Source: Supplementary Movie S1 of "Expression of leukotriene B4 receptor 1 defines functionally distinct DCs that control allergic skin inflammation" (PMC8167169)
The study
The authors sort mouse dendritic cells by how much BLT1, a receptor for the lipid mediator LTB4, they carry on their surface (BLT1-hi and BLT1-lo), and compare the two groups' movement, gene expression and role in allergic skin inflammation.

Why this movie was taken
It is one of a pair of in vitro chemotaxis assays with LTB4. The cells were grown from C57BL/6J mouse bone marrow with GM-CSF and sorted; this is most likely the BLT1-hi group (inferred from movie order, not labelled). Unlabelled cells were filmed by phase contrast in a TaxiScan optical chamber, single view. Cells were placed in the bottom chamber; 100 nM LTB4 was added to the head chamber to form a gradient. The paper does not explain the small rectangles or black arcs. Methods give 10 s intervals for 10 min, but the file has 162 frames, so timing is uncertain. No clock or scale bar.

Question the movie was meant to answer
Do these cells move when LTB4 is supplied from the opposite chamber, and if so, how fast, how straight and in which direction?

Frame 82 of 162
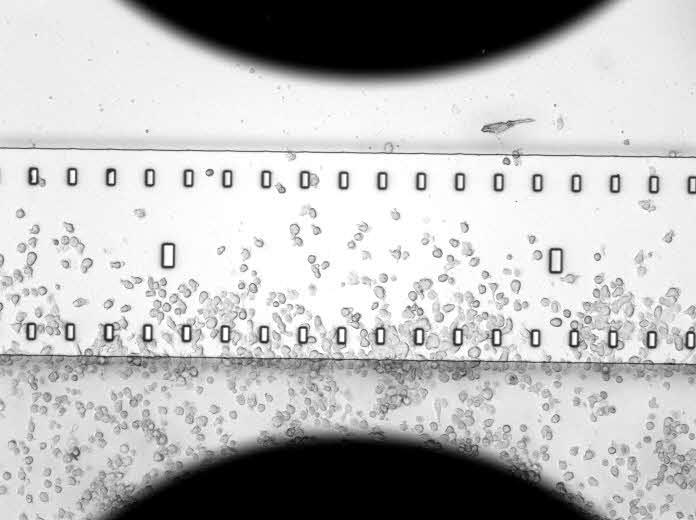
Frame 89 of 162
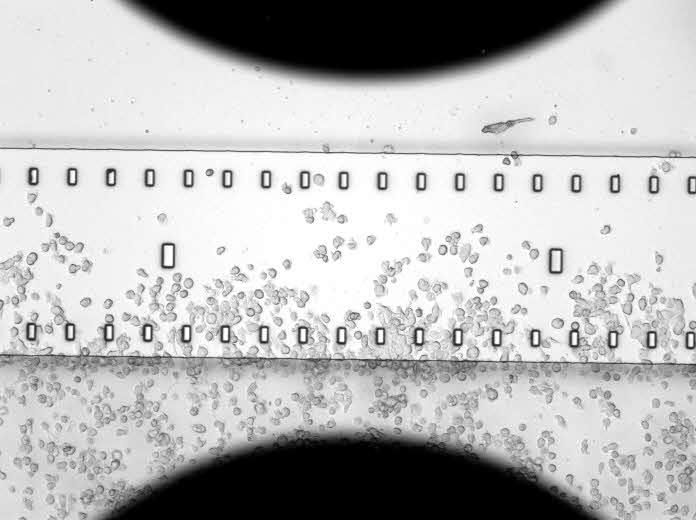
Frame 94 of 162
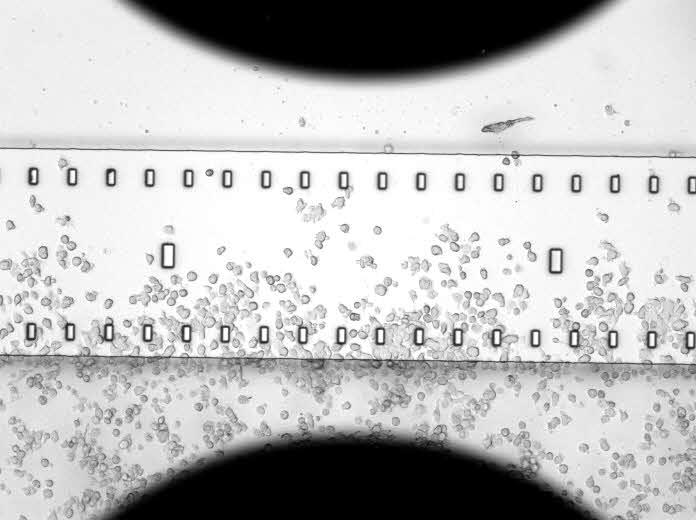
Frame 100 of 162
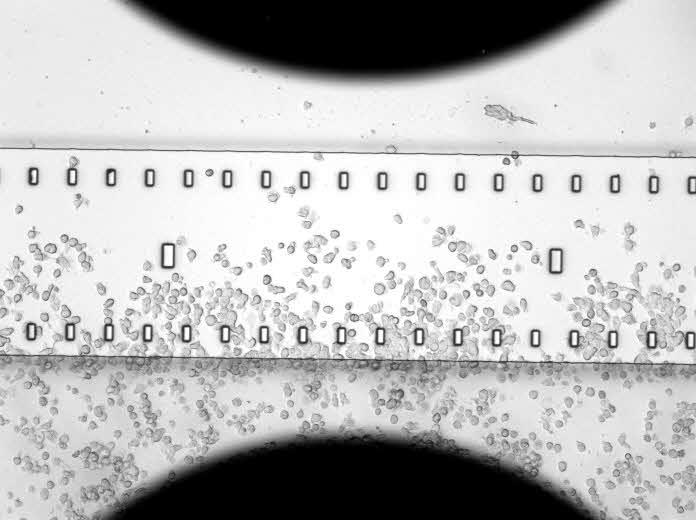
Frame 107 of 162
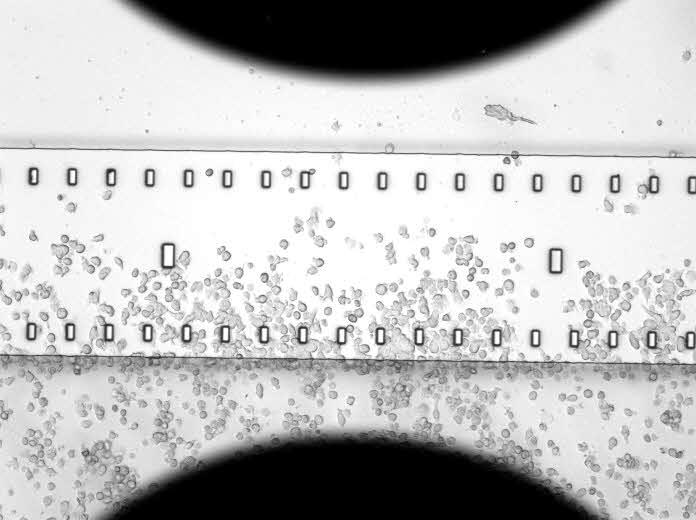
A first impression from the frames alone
A dense focus stays in one lateral lane and climbs toward LTB4 while its outline changes. Seen: crowding between the first pillars and mid-terrace recurs in about the same lateral lane for most of the second half. It is broad around frames 82-115, compact near the first pillars at 125-129, extended at 135-142, a narrow column at 148-149, a tightly packed mass with rather sharp sides at 157, and broader but still dense at 162. The notes judged each form as a short-lived cluster. At the scale of the whole movie the site persists and moves up-gradient even if its cells are exchanged. Inference: this could be a collective stream maintained by adhesion, a weak moving relay focus, or uneven supply from below. Persistent location with rapid turnover would differ from simple sticky clumping.

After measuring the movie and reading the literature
Moving dendritic cells keep a lasting crowded lane
In one movie of dendritic cells crawling toward LTB4, a crowded patch settled in one sideways position, thickened and reached further up the channel while its fine pattern changed quickly; why it formed is untested, but independent wandering from an uneven entry could account for most of it without the cells attracting one another.

What is untested comes first: nobody can say from this one movie why the crowd forms. Cells inside it cannot be followed, no cells lacking LTB4 synthesis or BLT1 were filmed, and no other movie has comparable density.

What is seen is clear. On the LTB4 terrace of the probable BLT1-hi movie, a crowded patch lies between the left large pillar and the channel centre. Its peak stayed at x 205-285 in 40 of 40 frames from 121 to 160, but in only 21 of 38 from 83 to 120. The reader's "same lane" thus holds for the last quarter of the movie. Coverage rose from 0.33 to 0.87 while the strip beside it stayed at 0.27-0.41. The upper edge advanced from row 282 to 230 between frames 103 and 157; the peak extended in steps and then held near rows 280-290. Weaker lanes lie near x 80, 460 and 600.

The patch is not an inert clump. At matched coverage its texture changed faster than elsewhere on the terrace in 34 of 35 frames, and faster than the similarly dense right lane in 28 of 32, while pillars stayed fixed. This shows movement or reshaping; exchange of cells is inferred. Nor does it mirror the loading chamber, which is sparse just below it.

Does the lane need interaction between cells? Isolated cells wander widely and advance slowly, so a wide lane should dissolve slowly. Independent simulated walkers entering by the measured first-pillar-row profile matched or exceeded the persistence in 41-56 of 60 runs. They reached the observed contrast in only 5 of 60 and the peak in 3 of 60. With uniform entry none of 60 reached contrast or peak; with loading-chamber entry, 0 and 1 of 60 did. Persistence is therefore ordinary; the strength of crowding is only borderline explained. The entry row is also contiguous with the focus, so that null is partly circular. Searches for convergence conflicted, inward with 42 steps and not inward with the larger tracker, and the patch did not narrow.

The source paper prints the patch in Fig. 2a without comment and measures single cells only. The nearest paper I opened, PMC13626474, predicts aggregation close to efficient chemotaxis in simulations; LTB4-driven clustering is known in neutrophils. What remains new is one described lane in dendritic cells. Uneven entry with slow mixing is the likeliest cause, a contact-held stream the main rival. Sparse labelling at matched density, with LTA4H-null or BLT1-blocked cells, would decide.

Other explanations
1. Contact- or adhesion-maintained stream with exchange (about 20%). For: packing up to 0.94, contrast and peak above most null runs, pattern not static. Against: exchange not measured; the texture is less stable in the focus than elsewhere, which argues against a rigid clump.
2. LTB4 relay or secreted-attractant focus (about 8%). For: BMDCs make LTB4 when given an ionophore (Fig. 2e). Against: convergence not established. A first tracker with 42 steps gave +2.2±0.7 px/frame toward the focus; the larger tracker gave -0.5 [-1.2, 0.1] (38 tracks, 170 steps) and inflow at the empty strip near x 320-340 instead. It loses cells in crowds, so neither settles the point. The focus width did not shrink (SD 43-54 px).
3. Focus mirrors a dense loading patch (about 2%). Against: checks.
4. Device effect, such as uneven gap or local flow (about 5%). For: uneven entry with a lasting void near x 540. Against: S2 does not share the dense focus, but cells there are too few and the chip may differ.
5. Drift or splice: excluded by registration and the pillar control.

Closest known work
Nearest opened: PMC13626474 (passages opened): agent-based model in a simulated chemotaxis chamber; autoattractants such as LTB4 improve chemotaxis or, near the same conditions, drive slow-moving aggregates. Same: crowding during chemotaxis. Differs: simulation, self-generated gradients, no dendritic-cell data.
PMC7372224 (passages opened): zebrafish neutrophil clusters self-organised by LTB4 at wounds; different cell, in vivo, necrotic target.
PMC8152805 (passages opened): human leukocyte swarming in vitro on bioparticle clusters with added LTB4; fixed target.
PMC8167169 (source, passages opened): same movie, single-cell measures only.
PMC8262914 (search abstract only): LTB4 as secondary gradient in neutrophil chemotaxis.
Left as new: only the description of one lasting, internally changing dense lane of dendritic cells in an imposed LTB4 gradient. None of the papers returned in the searches describes it, judged from titles and openings.

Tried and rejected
- Template matching of single cells: a 10-frame-gap control still passed 39%, too permissive; velocities not used.
- First blob tracker: apparent inward motion from 42 steps, not reproduced by the larger tracker.
- Larger tracker: track lengths beat a 6-frame-gap null (90th percentile 7 against 3), but crowded cells merge in segmentation, so it samples sparse regions and cannot measure exchange inside the focus. Its steps feed the simulations, so these may misrepresent motion in the crowd.
- Narrowing of the focus: second-moment width stayed at 43-54 px.
- Mirroring of the loading chamber: not supported.
- Uniform-entry null: rejected (0 of 60 for contrast, peak and spread). Entry-row null: not rejected for persistence, borderline for contrast (5 of 60) and peak (3 of 60). Smaller earlier runs agree.

